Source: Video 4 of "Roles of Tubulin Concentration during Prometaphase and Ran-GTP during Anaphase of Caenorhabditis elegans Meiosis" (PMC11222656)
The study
The authors ask how the female meiotic spindle, which has no centrosomes, assembles near chromosomes. They test the Ran pathway and follow how soluble proteins, including tubulin, are distributed in oocytes and meiotic embryos.

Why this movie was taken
To follow free tubulin dimers without microtubule-depolymerizing drugs. The worm expresses GFP::TBA-2(T349E) (green), a mutant alpha tubulin that can pair with beta tubulin but cannot polymerize, and mCherry::histone (red), which marks chromosomes. Worms were anaesthetised and mounted whole for spinning disk confocal imaging. One two-colour panel; the caption refers to a meiotic embryo filmed across the two meiotic divisions. More than one green cell is in view, and the caption does not say which to follow. The printed clock runs from 0 to 61 min over 62 frames, about 1 min apart (the methods give 30 s for meiosis movies). No scale bar is visible in the frames supplied.

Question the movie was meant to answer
How is non-polymerizable tubulin distributed between the region around the chromosomes and the rest of the cytoplasm, and does this change over time?

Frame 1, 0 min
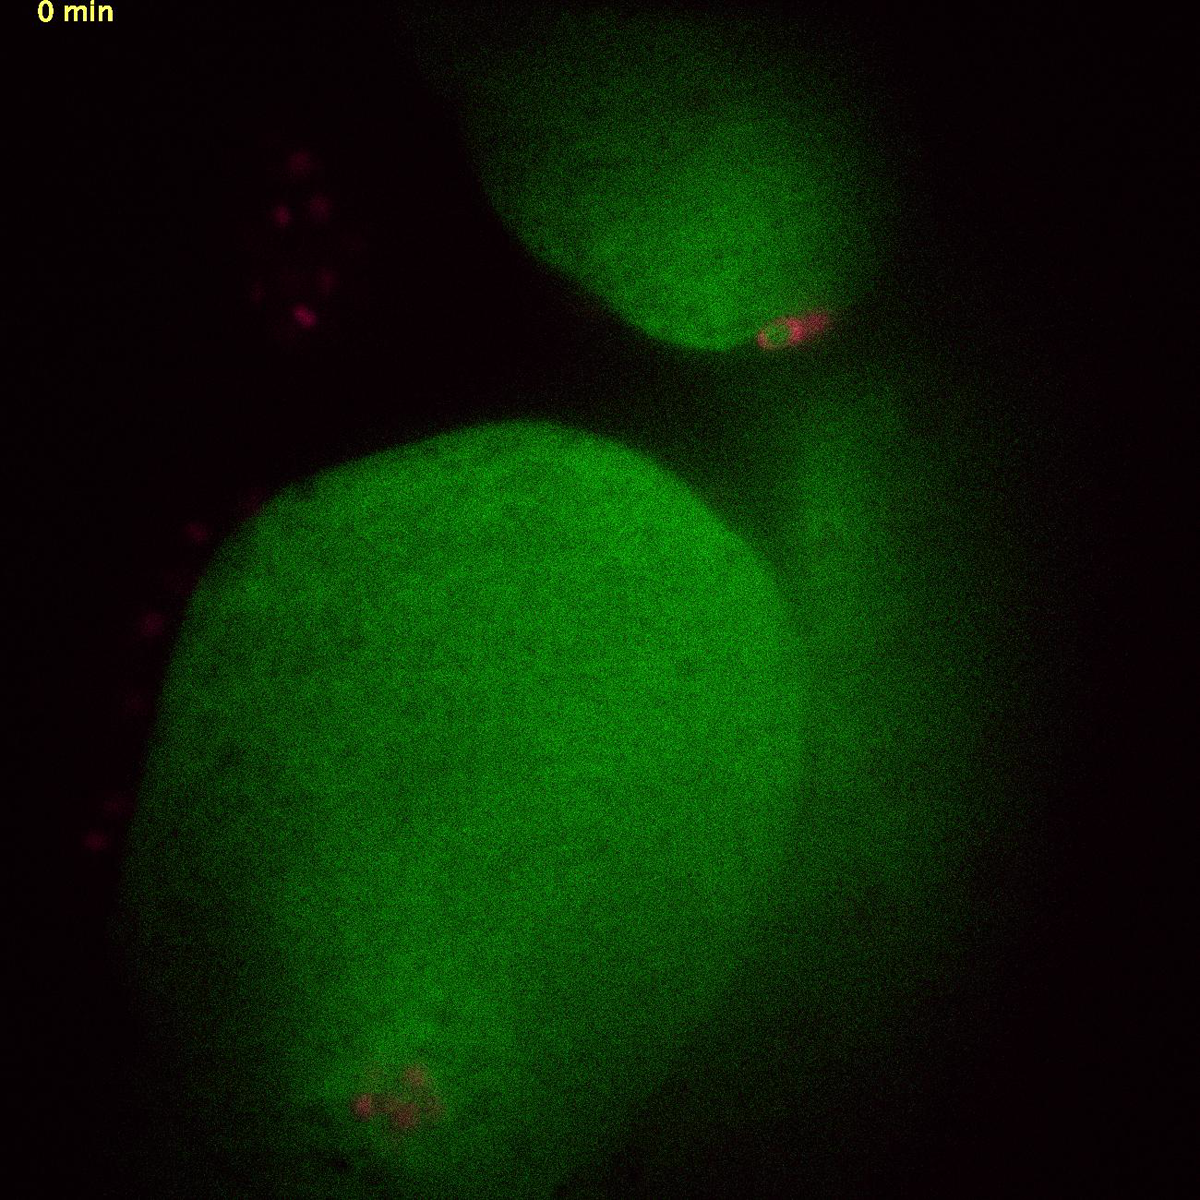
The C. elegans oocyte builds its meiotic spindle without centrosomes, so the chromosomes themselves must help specify where microtubules form. In the Ran model, chromatin-bound exchange factor generates Ran-GTP, which releases spindle-assembly factors from importins nearby. A separate possibility is that soluble tubulin is itself concentrated around the chromosomes, which would favour polymerization there. GFP::TBA-2(T349E) tests this, because it joins tubulin dimers but not the microtubule lattice, so any local enrichment should report free dimer rather than spindle fibres. After fertilization, two divisions on a small spindle near the cortex normally discard chromosomes into two polar bodies.

At the start, the large cell is probably a maturing oocyte at ovulation or a newly fertilized embryo; sperm entry is not visible. Its mCherry::histone-marked chromosomes form a tight cluster of several separate masses near one end, without the round haze of nucleoplasmic histone that fills an intact oocyte nucleus, so the nuclear envelope has probably already broken down. No anaphase split is clear. Free tubulin fills the cytoplasm without visible filaments, and any excess around the chromosomes is too weak to settle from one frame. The second tubulin-filled cell is probably an older embryo. The bright ring of histone pressed against its near end encloses a tubulin-containing core rather than a tubulin-poor one, so it is more likely polar body material than a somatic nucleus. The small histone spots outside the cells, where GFP is absent, are probably sperm.

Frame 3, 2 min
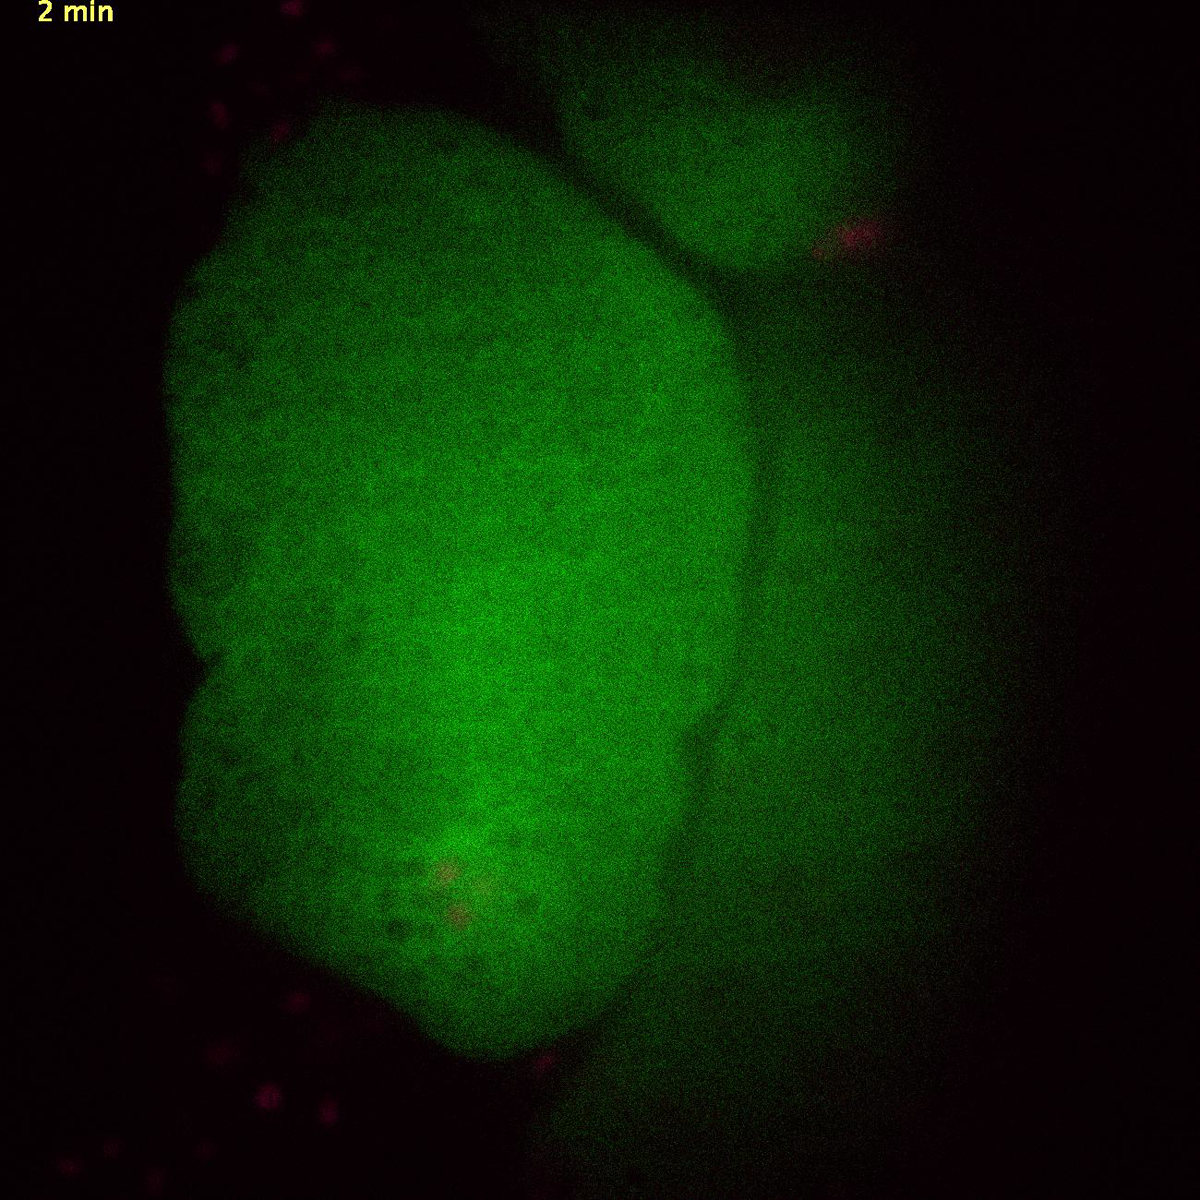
The large cell is probably being ovulated or pushed through the reproductive tract, driven by contraction of the surrounding somatic tissue. Its end opposite the chromosomes bulges first. The cell then advances much further than the older embryo beside it, lengthening and becoming indented on both sides, so stage drift alone is not enough to explain this. The chromosomes lie at the trailing end, as expected of an ovulating C. elegans oocyte, and the probable sperm now lie near both ends, as they would in the spermatheca, which stores the sperm and is where oocytes are fertilized [PMC3650001].

The chromosomes stay in separate masses and show no anaphase. Fewer are in view now, most likely because some left the focal plane. Free tubulin is now roughly a quarter brighter immediately around them than a short distance away, in cytoplasm dotted with small dark inclusions, probably organelles that exclude it. That favours local enrichment, but the brightness extends broadly into the cell centre, and movement through the focal plane could contribute.

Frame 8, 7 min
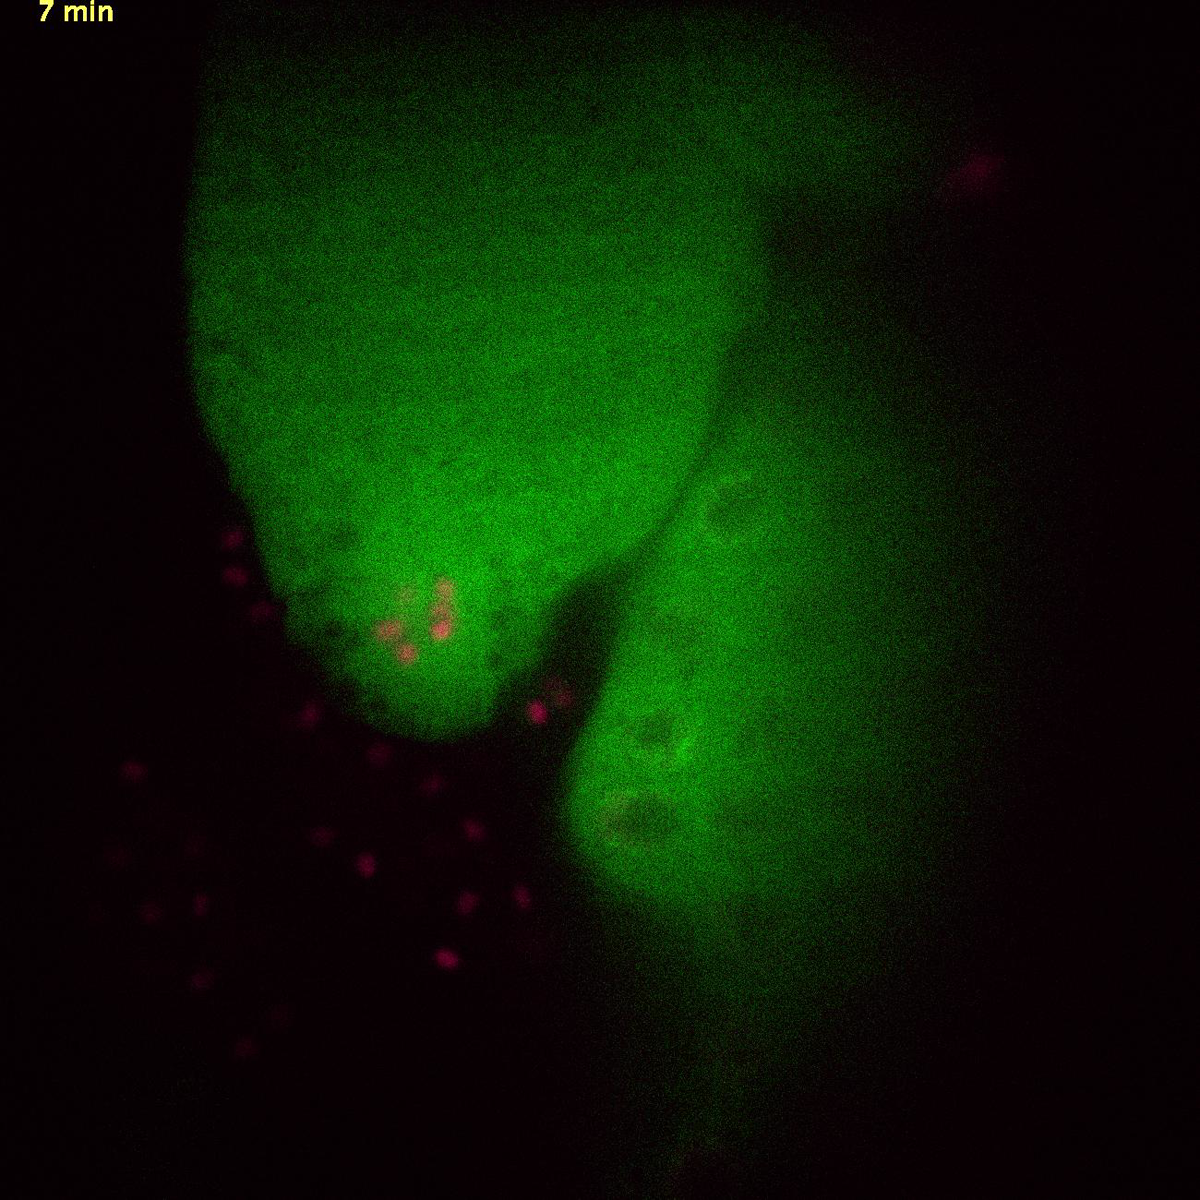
The large cell is probably being squeezed out of the spermatheca toward the uterus. Its trailing end advances slowly at first, with shallow indentations that shift along its side, then moves sharply in the last minute and tapers, while the histone mass on the older embryo barely moves. Small histone spots, probably sperm, lie in the space behind it, as expected if it has entered the sperm store. Fertilization is therefore plausible, but not seen.

About five or six chromosome masses reappear at the trailing end, so the earlier drop was a focal effect. Six bivalents are expected before anaphase I, and none has split.

A brighter zone of free tubulin stays with the chromosomes as the cell deforms, which strengthens the case for local enrichment. Dark inclusions lie mostly around this zone, so organelle exclusion could leave more room for soluble tubulin there.

The neighbouring tissue now shows several tubulin-poor ovals in one shared cytoplasm, and faint histone outlines some of them as rings. This is probably the syncytial germline of the gonad arm, whose meiotic prophase nuclei carry their chromosomes around a large nucleolus.

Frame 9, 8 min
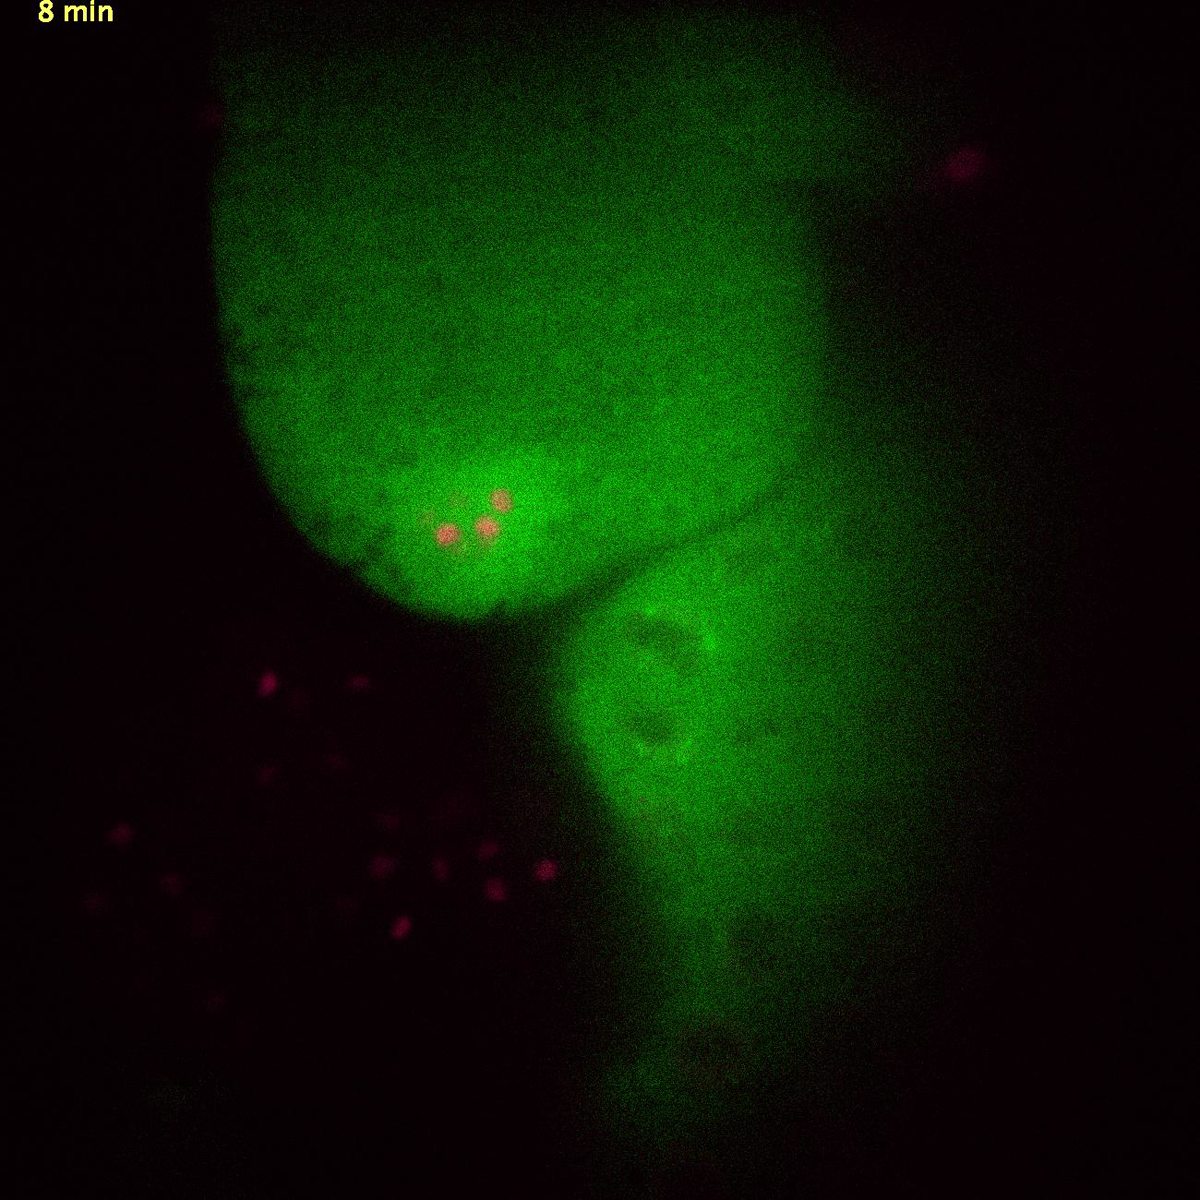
The large cell has probably cleared the spermatheca, and the constriction at its trailing end has released. In one minute its tapered tip draws forward and becomes a smooth, broad dome, while most of the probable sperm stay behind with only a small shift, so stage drift cannot explain the movement. The neighbouring tissue shifts the same way and closes much of the gap between them, so both are probably being moved by the same muscular contraction.

The chromosomes travel with the dome. Three masses are sharp and others faint, probably because the cluster tilted out of focus, and there is still no anaphase split.

Free tubulin now forms a clearer zone enclosing the chromosomes and extending well beyond them, brighter than the cytoplasm on all sides. The neighbour does not brighten similarly, so local enrichment is better supported. Its breadth suggests a whole spindle region rather than tubulin bound to chromatin. Real accumulation and a better-centred focal plane could both sharpen it, and organelle exclusion remains a possible cause.

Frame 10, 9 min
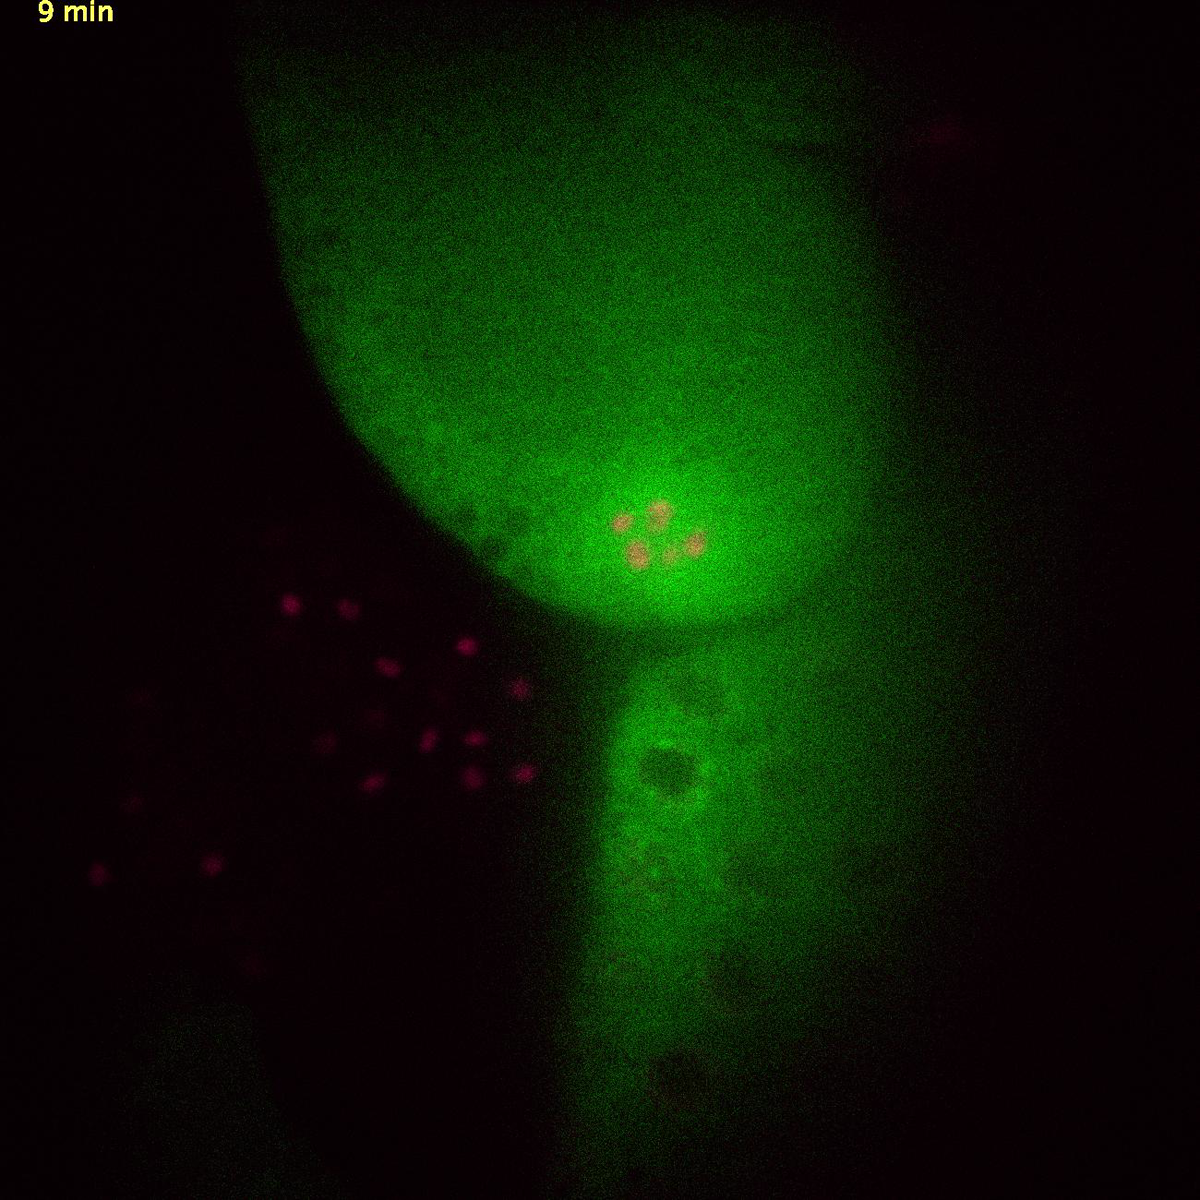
The large cell is still being shifted or rolled, probably by contraction of the surrounding tract. Its chromosome-bearing end swings sideways until it lies directly against the neighbouring germline. The germline's nuclei are displaced away from it while the probable sperm close in, so these opposed movements cannot be simple stage drift.

Five chromosome masses are distinct, one elongated and perhaps two overlapping. This fits six unsplit bivalents that have tilted back into focus, loosely grouped without a clear metaphase row.

The free-tubulin zone travels with the chromosomes and surrounds them more brightly, fading gradually without a sharp boundary. A fixed illumination gradient cannot explain this tracking, although better focus and a more central field position could add brightness. Dark inclusions lie toward the cortex beside the zone, so organelle exclusion remains possible. In the germline, by contrast, an intact nucleus, ringed by faint histone, excludes free tubulin, with a brighter rim outside. An open spindle region therefore appears to admit and concentrate dimers that a nuclear envelope keeps out.

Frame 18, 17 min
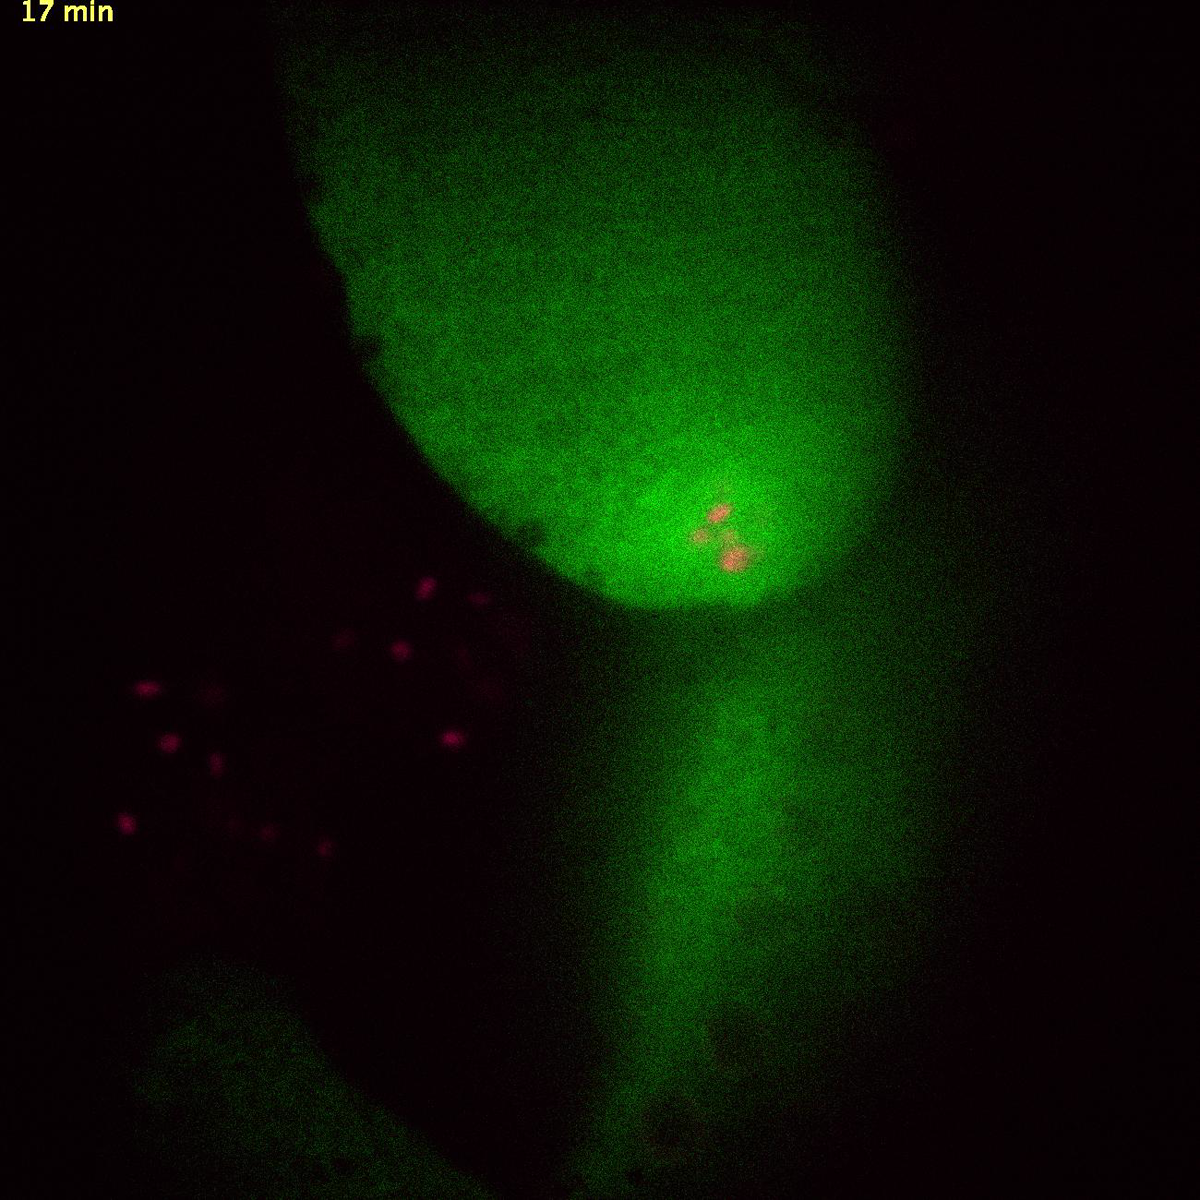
The chromosomes are probably assembled on the meiosis I spindle, and the view of them is changing. By 12–13 min they resolve into six or seven masses, with several around a central one. This resembles the rosette that C. elegans bivalents form when a metaphase plate is seen end-on, so the loose grouping at 9 min may have reflected viewing angle. A seventh mass could be one bivalent's two halves resolving.

The set then fades to one sharp mass at 16 min and returns as a narrower, oblique group at 17 min. The spindle may be compacting or rotating, as it does before anaphase in other work. However, the germline nuclei and the sperm pattern change abruptly at 17 min, indicating a new focal plane. No anaphase split is clear.

Free tubulin stays enriched around the chromosomes for the full eight minutes, shifting sideways with them and showing no filaments. The zone holds its brightness at 15–16 min even though most bivalents have left focus, so it extends deeper than the chromosome group. The bivalents themselves appear as darker spots within it, about a tenth dimmer than the tubulin between them. Free dimer is therefore filling the space around the chromosomes, not coating them.

